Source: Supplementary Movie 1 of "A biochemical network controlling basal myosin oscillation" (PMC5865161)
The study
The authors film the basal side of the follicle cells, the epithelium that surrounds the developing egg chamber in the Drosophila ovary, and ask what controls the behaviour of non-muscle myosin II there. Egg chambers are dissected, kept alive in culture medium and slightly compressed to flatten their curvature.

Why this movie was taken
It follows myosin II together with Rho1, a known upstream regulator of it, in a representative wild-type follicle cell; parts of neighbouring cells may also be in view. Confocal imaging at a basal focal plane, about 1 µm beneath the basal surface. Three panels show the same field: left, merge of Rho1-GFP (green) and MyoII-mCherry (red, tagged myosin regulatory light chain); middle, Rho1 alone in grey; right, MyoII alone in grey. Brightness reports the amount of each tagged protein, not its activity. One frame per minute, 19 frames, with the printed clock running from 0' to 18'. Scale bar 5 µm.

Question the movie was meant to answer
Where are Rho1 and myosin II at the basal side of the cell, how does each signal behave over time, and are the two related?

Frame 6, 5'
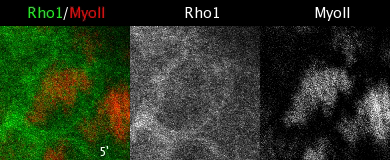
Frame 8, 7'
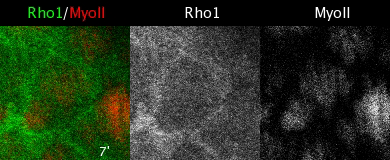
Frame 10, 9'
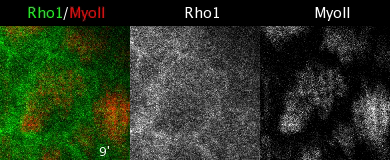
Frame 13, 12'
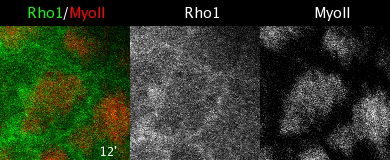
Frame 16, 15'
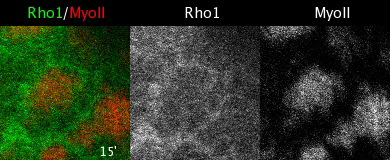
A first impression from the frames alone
Two regions of one cell unload myosin in opposite order in successive cycles. Seen: at 6'-8' the upper domain loses most of its myosin while the lower-left end becomes a compact bright patch, which lasts to 9'-10'. At 14'-15' the lower-left arm empties while the upper domain stays dense or gains, up to about 16'. Known: basal myosin pulses are usually scored as one whole-cell signal. Inference: assembly and release are set in at least two subcellular domains that can uncouple, merge (10'-13') and swap order. Neither region is then a fixed pacemaker or a fixed reservoir. A limited myosin pool shared between the ends, or a slow wave whose direction changes, would also give this. A whole-cell average would hide it and could make the rhythm look irregular. One cell and two cycles are little evidence.

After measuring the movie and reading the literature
One corner of the cell pulses myosin first
In the one fly egg-chamber cell filmed here, the motor protein myosin does not rise and fall everywhere at once: over two pulses one corner mostly ran minutes ahead of the rest, as expected from the one-sided activation wave the authors already describe, and a swap of order was not supported.

The tests that would settle this, ROCK imaged in the same cell, a z-stack and more cells, cannot be run on this file. The finding rests on 1 cell and 2 pulses.

Myosin II at the base of Drosophila follicle cells pulses every several minutes. The first reader saw two parts of one cell lose myosin in opposite order in successive pulses. The changes are real. Between 5' and 8' the upper domain falls to about 0.40 of its level while the lower-left end rises about 1.5-fold; between 12' and 15' the upper domain holds or gains slightly while the lower-left falls to about 0.34. These ranges survive drift correction and 400 shifted placements, and the patch lies inside the cell's Rho1 ring.

The swap is not supported. The lower-left end dips at 5' to two thirds of its first peak and then climbs about 1.8-fold to a larger one at 9', so the patch looks like an early start of pulse 2 rather than a leftover of pulse 1. By half-times the lower-left is ahead in 3 of 4 transitions: level in rise 1, then 1.5, 2.3 and 3.0 min early. The trough is shallow, so this division is partly inference. Three other regions are also lowest at 7'-8'. Rho1 ring contrast is steady, which argues against uniform focus loss, but tilt is not excluded.

The simplest account, about 65%, is activation that starts on one side and crosses the cell. Movie 2, which images ROCK, shows ROCK and myosin lags of the same sign in all 7 transitions measured. Movie 3 gave no lag and Movie 5 no clean rhythm, so a lag is clear in 2 of 4 measured cells. Two weakly coupled oscillators would look similar.

The source paper, PMC5865161, already has this wave: ROCK and myosin flows from the junction, a one-sided model with slanted myosin kymographs, and the statement that ROCK activation starts preferentially on one side of a cell, cause open (simulation). What it leaves out is this cell's internal lag: Fig. 2b is a whole-cell average closely matching my trace.

One lead remains. In Movie 2, 1 cell, cycles 1-2 start lower-left and cycles 3-4 upper-right, in ROCK and myosin, with the axis refitted each cycle. Some lags are below one frame. I found no such report in the source; PMC11001887 describes pulsation switching between random ruffles at a later stage. Kymographs at 10-15 s with a membrane marker, in 20 or more cells over four cycles, would test whether the start site is fixed.

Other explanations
1. Two subcellular domains that swap order (first reader), or two weakly coupled local oscillators, about 15% in this cell. For: opposite changes at 6'-8' and 14'-15'; LL keeps about two thirds of its first peak while the upper domain falls to about 0.37. Against: LL dips at 5' and then exceeds its first peak.
2. Focus change or tilt, about 12%. For: besides the upper domain (min 8'), a neighbour's arm (min 7'), the bottom patch (8') and the right-hand body (74.0, shallow min 8', after falling from 103) are all lowest at 7'-8', and medial Rho1 in the upper area dips about 10% at 6'-7'. My first version wrongly said the right-hand body does not dip. Against: Rho1 ring contrast is steady, 12.1-13.4; uniform defocus cannot raise LL; myosin changes over 2-fold. Tilt is not excluded.
3. Shared, limited myosin pool, about 5%. Against: mean in a fixed cell mask goes 1.43, 0.72, 1.21 of its average; both ends rise together at 0'-3'.
4. Patch in another cell, about 3%. Against: inside the Rho1 ring after registration.
Drift alone: rejected (registration plus 1.5 px jitter).

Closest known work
Nearest: PMC5865161 (source, opened). Same one-sided, directed ROCK/myosin pulses in the same cells. Left as new: only this cell's plotted-nowhere internal lag and, as a lead, cycle-to-cycle reversal in 1 cell of Movie 2.
PMC11001887 (opened, searched passages): later-stage follicle cells; pulsation of Rho1, Rac1 and local area frequently switches between random ruffles. This already shows a changing subcellular pulse site, so it narrows the reversal; differs in stage and in being tied to ruffles.
PMC4759631 (opened, searched passages): Flw and basal oscillations; no within-cell wave in the passages returned.
PMC5399299 (opened, searched passages): adhesion controls where ROCK and myosin oscillate; no lag between ends in the passages returned.
PMC5783953, PMC9206115 (not opened, abstracts only): travelling actomyosin fronts and Rho waves as a class.

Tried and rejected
Rejected: drift as the whole cause; saturation and repeated frames; conserved pool; another cell's patch; uniform focus loss, tilt not excluded.
Results against my reading: rise 1 lag zero; LL trough shallow; upper-domain minimum shared with three other regions at 7'-8'; Rho1 at the LL vertex falls from about 146 (7'-8') to 104 (14') with no rise that marks the patch, partly fixed-region drift; frame-to-frame changes in the two regions correlate weakly, +0.15, so they are not strictly opposed; Movie 3 ends correlate best at lag 0 (0.42), though its upper end hardly pulses in the second cycle (76-85 against 86-112), an amplitude difference rather than a lag; Movie 5 has a flat cross-correlation, 0.42 at -1, no clean rhythm.
Not done: a sixth movie could not be opened; Movies 7 and 9 were not measured; the intervals cover region and registration choice, not cell-to-cell variation.

